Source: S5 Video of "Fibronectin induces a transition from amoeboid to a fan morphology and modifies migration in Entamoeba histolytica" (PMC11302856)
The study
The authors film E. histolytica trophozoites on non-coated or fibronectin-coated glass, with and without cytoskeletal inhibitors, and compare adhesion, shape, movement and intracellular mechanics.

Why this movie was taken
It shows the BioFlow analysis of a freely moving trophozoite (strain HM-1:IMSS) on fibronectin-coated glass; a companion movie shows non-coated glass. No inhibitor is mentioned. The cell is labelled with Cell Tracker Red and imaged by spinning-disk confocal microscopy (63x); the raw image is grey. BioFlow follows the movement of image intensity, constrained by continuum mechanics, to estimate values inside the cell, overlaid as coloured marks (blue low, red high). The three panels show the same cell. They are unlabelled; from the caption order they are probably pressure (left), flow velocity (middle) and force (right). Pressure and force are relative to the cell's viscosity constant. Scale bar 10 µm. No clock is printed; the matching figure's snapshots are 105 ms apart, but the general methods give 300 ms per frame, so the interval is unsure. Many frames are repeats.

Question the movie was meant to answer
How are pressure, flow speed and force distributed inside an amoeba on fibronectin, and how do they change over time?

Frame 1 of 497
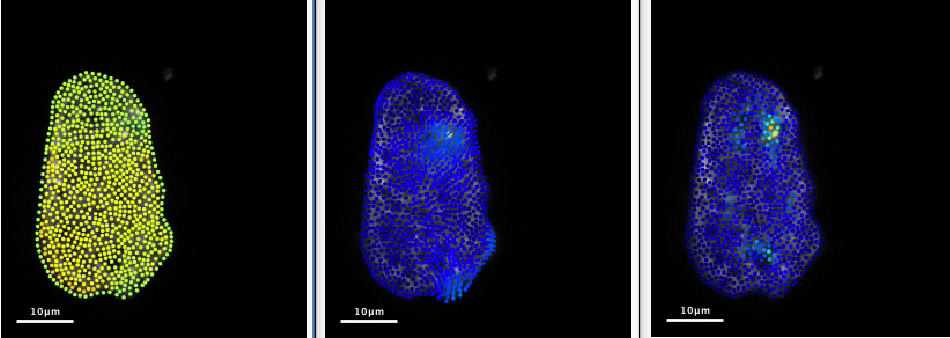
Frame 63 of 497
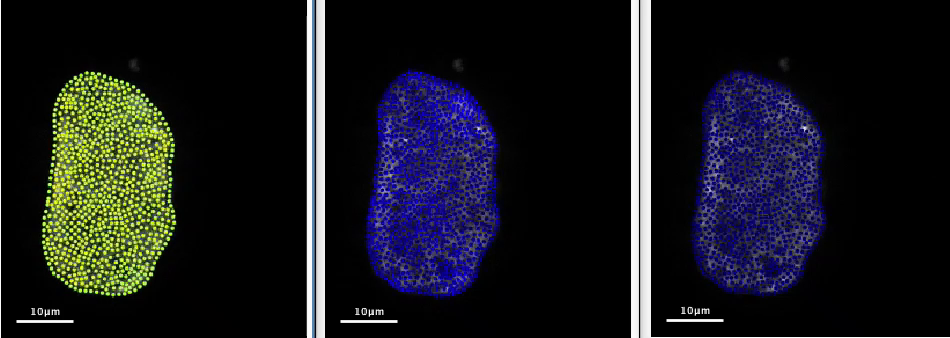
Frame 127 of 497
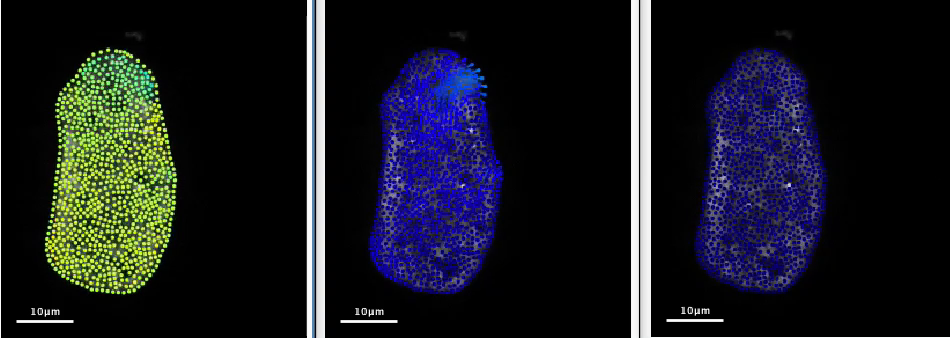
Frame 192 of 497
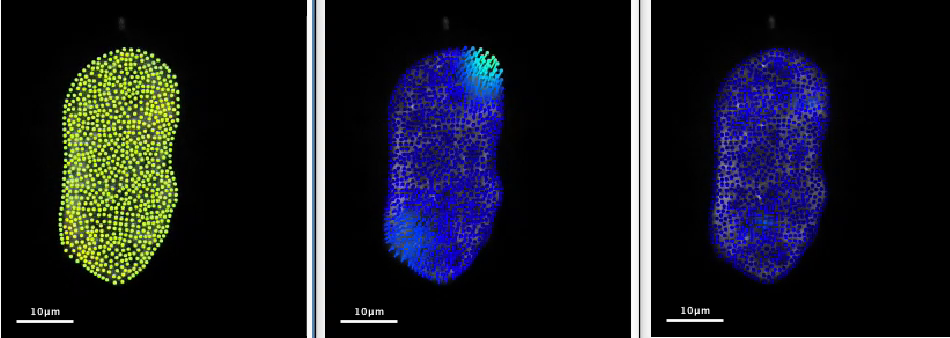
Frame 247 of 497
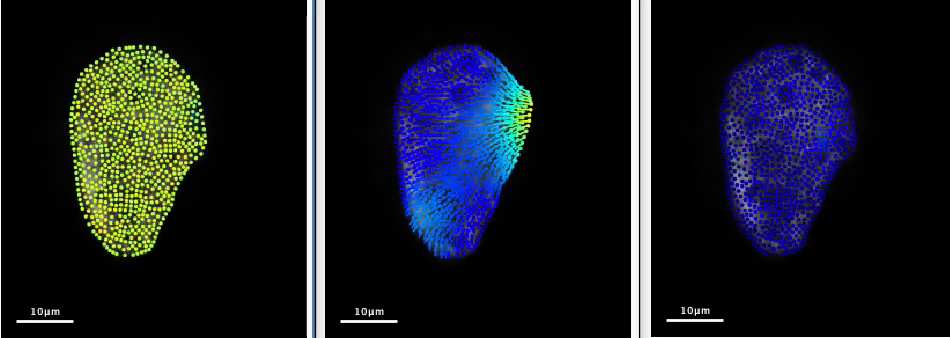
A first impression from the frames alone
Switching fronts stay on one side; the opposite flank never clearly protrudes. Seen: in the sampled frames every strong outflow (15-29, 85-127, 183-197, 225-253, 267-281, 304-393, 449) leaves through one flank, its shoulder, the adjoining tip or the corner reached by the turn. The opposite long margin shows no outward fan and only stays put or draws in. The notes call front identity labile, and it is over short times, but this suggests a lasting polarity that restricts where the cortex may yield. Inference: the silent side could have a stronger, more contractile or better membrane-attached cortex, or firmer fibronectin adhesion, giving local randomness within a stable front half.

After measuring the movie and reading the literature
Amoeba's protrusions switch, but its rear stays silent
In one amoeba crawling sideways on fibronectin, none of 15 measured protrusions came from the trailing side, which fits the fixed rear the paper already describes and is neither special to fibronectin nor shown to be lasting.

Two tests that the claim needs could not be run. No second fan-shaped cell was filmed at this resolution, and no cortex, myosin or adhesion marker is present. Two others came out against its wider form. The one glass cell has the same silent arc. In the many-cell fibronectin movie the first rear later protrudes in 11 of 31 tracks. The cause is therefore untested, and a lasting ban on one side is not supported.

The observation itself holds in this cell. I measured the outline in 115 distinct images. None of 15 protrusion events is centred on the left to lower-left arc, and the count stays at zero for every threshold and outline tried. The left flank never advances more than about 2 pixels per image, while the right reaches 14.8. It is silent while the cell has barely moved, and stays so through a turn of about 100 degrees. The size of the silent arc depends on threshold, from 24 to 49 percent of the perimeter. The statistics are also softer than they look: with only five independent events the gap would have p 0.14. One edge that was quiet early, the lower right, later becomes the main front.

The plain reading is that the cell crawls sideways and the silent flank is its rear. The raw S3 movie shows the same cell, which the authors use as an example of lateral migration. They describe fan-shaped cells with a straight, actin-rich rear and a broad front. Their methods measure contour, speed, angle and internal flow, but not where the edge protrudes. A silent rear is also expected of moving cells: fibronectin cells in S2 have a median silent arc of 60 percent over matched displacement, falling to 36 percent over whole tracks.

A contractile or firmer rear is plausible, given the paper's actin images of other cells and the myosin band at the rear of fan-shaped Dictyostelium. It is inference here.

I looked for something newer in how fronts move. One event slid steadily by 71 to 115 degrees in every version of the analysis, and a second slid in most. But tipward motion overall was 7 of 15, which is chance, and protrusions on glass slid too. Travelling protrusions are known from strongly adherent keratocytes and Dictyostelium. I found no report for Entamoeba, yet one clear event in one cell is not a finding. The core is in the source paper; the remainder is a small kinematic detail.

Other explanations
Percentages are my judgement and overlap.
1. Geometry only: any translating object has a withdrawing side. Supported by the 60% matched silent arc in S2 and by glass; weakened by early silence and silence through the turn. About 25% as the whole story.
2. Firmer fibronectin adhesion at the rear. Permanent pinning is excluded because the flank retracts; transient adhesion is untested; the glass cell speaks against a need for it. About 20% as contributor.
3. Stiffer, more contractile or better attached rear cortex. Fits the paper's dorsum; untested here. The rear/front dye ratio (median 1.11, 78% of images above 1, early ones below 1) is cytoplasmic and does not test it. About 50% as contributor.
4. Chance in a short recording. If there are only about 5 independent events, the gap has p 0.14, so this cannot be excluded. About 10%.
5. Artefact from repeats, splice, drift or rendering. Both panels and raw S3 outlines agree. About 2%.

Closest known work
Nearest: PMC11302856 (source, opened): same cell, lateral mode, actin-rich rear, broad front. Left as new: only the edge count (0 of 15 events at the rear) and the order of fronts in one cell.
PMC3086868 (opened): keratocytes on high adhesion have travelling protrusion waves; large adhesions and myosin biased to the rear. Differs: fish cell, molecular maps, 100-400 s periods.
PMC3305346 (opened): Dictyostelium protrusions start at the front and travel back on roughly alternating sides. Differs: organism, elongated motion.
PMC8666840 (opened): fan-shaped Dictyostelium with a myosin II band along a straight rear. Differs: stable front.
PMC3071361 (opened): E. histolytica pseudopod front and uropod rear; myosin II and actin in uropod fractions. Differs: ligand-induced.
PMC6117912 (opened): E. histolytica on fibronectin patterns, persistent movement, rear uropod; no edge kymograph.
PMC4598863 (not opened, abstract only): rear formin cortex impedes blebs in Dictyostelium.

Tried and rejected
Tipward sliding as a rule: rejected, 7 of 15 and threshold-dependent. Fibronectin-specific restriction: rejected on the one glass cell. Permanent silence: 11 of 31 S2 tracks against it. S3 as replicate: rejected, same cell. Yellow-outline segmentation of S3 failed in many frames and was replaced. Rear dye brightness as cortex evidence: rejected. Rayleigh p about 4e-4: not relied on, because events are correlated. Kymograph row 79 (frame 318), an outsized step, was excluded from event statistics. Not possible here: marker imaging on both flanks, a second high-resolution fibronectin cell, a longer record of this cell, speeds in um/s (interval contradictory).

